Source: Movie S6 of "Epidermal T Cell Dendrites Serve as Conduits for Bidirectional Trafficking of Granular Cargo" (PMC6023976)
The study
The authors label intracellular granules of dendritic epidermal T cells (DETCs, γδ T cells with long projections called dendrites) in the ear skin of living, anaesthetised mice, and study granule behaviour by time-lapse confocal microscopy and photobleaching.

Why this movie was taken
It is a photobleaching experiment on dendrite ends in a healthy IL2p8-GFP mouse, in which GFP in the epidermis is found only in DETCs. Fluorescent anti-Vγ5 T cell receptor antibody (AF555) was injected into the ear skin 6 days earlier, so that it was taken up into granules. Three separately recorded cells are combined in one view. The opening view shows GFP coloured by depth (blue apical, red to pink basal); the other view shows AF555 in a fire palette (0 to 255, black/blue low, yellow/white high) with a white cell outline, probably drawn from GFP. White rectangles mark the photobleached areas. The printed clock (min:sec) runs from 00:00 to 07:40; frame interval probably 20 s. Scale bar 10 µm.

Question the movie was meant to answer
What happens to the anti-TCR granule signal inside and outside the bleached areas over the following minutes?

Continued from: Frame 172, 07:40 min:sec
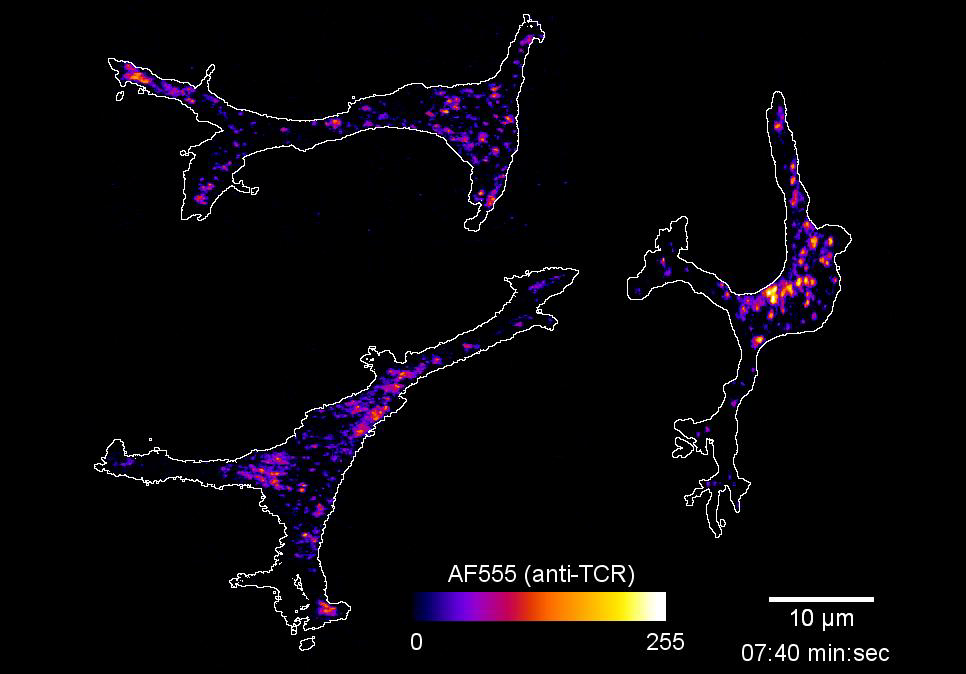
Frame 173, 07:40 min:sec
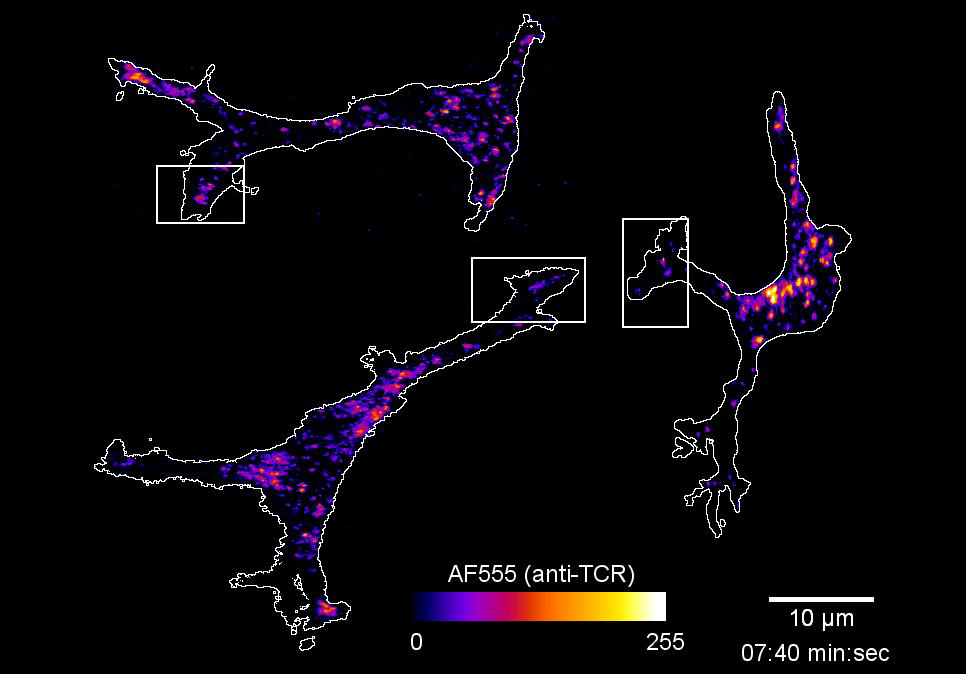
No time has passed. The clock still reads 07:40 and every granule and outline is unchanged, so the boxes now simply show which label has come back into the bleached zones.

The first cell's returned cluster lies well inside its zone, at roughly a quarter of the label bleached there, which confirms that AF555-labelled granules can repopulate an end, though its untreated sister branch remains brighter. The mid-depth cell has regained only about a twentieth, one moderate spot and a few dim puncta. Its nearest bright granules now sit about 3 µm back at the dendrite base, across an almost empty neck, so fewer sources lie close by. The sparse end holds a dim streak of label, but it began with few granules and swung from about half to a quarter of its original level in the last minute, so its final value says little by itself.

All three endings still lie largely within their original zones, as anchored dendrites should. Overall, recovery is partial, which fits slow exchange along the shaft with some retention at tips, but a shortage of arriving granules would look similar; bleached residents remain invisible, so their retention is inferred.

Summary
Dendritic epidermal T cells survey keratinocytes through dendrites and store internalised Vγ5 receptor in granules, which at 00:00 crowd some apical ends. By 00:20, bleaching had removed nearly all AF555 label from three dendrite ends, two strongly apical and one at mid-depth, but left the dendrites intact. Labelled granules moved both ways in the shafts behind them, including one inward run of about 2 µm per 20 s from 03:20 to 04:00, probably motor-driven. The first cell's bleached branch gained a weak cluster from 03:20, which weakened, reappeared at 05:00 and dispersed, then held a stronger group from 06:40 to 07:40. The sparse mid-depth end gained and lost label repeatedly. The mid-depth cell's apical end regained only a moderate spot and dim puncta. The bleached ends changed outline but stayed in place. This fits slow, intermittent exchange with the rest of the cell, with arrivals often lost and sometimes retained.

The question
The movie answers this mostly. Inside the bleached areas, signal falls to about 0 to 4% of its starting level at 00:20 and returns incompletely and unequally: to about a quarter by 07:40 in the first cell, about a twentieth in the mid-depth cell, and between roughly a tenth and a half in the sparse end, which began with few granules and swings from frame to frame. Outside, total label stays within about 10% of its starting level while granules move and regroup, so general bleaching is excluded. The first cell's sister-branch granules are not strictly parked: they form a chain at 05:40, and the main cluster finishes about 3 µm nearer the tip. Rapid free mixing is therefore unlikely. Slow return is not proof of a special anchor at the tips: in the companion recording of bleached cell bodies (Movie S8), label also came back to only about 5 to 10% by 10:20. Bleached residents are invisible, depth movement can change brightness, and levels read from a display palette in three cells cannot give an exchange rate.

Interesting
First, the cell with the sparse bleached end keeps a small bright cluster at one untreated apical ending in every AF555 frame, while another apical ending stays nearly empty. Individual contacts may capture granules to different degrees. Persistence is clear; unchanged membership is not. Photoconvertible granule labels with a receptor-signalling marker would test this.

Second, granules in that cell's long dendrite enter the bleached end and leave it again within a minute or so, and the inward run suggests retrograde transport, perhaps carrying receptor toward degradation. I am moderately confident of the run, which rests on two clear steps, and less of its purpose. Faster volumetric tracking, microtubule or dynein inhibition and a lysosomal marker would help.

Third, the mid-depth cell's long dendrite, which runs through the middle layers, shortens by about 3.5 µm after 00:20, with its distal granules ending closer to the body, while its bleached apical end stays put to within about 0.5 µm. Anchoring may depend on contact. Confidence is moderate, since focal drift is possible; full-depth imaging alongside labelled keratinocyte contacts would test it.

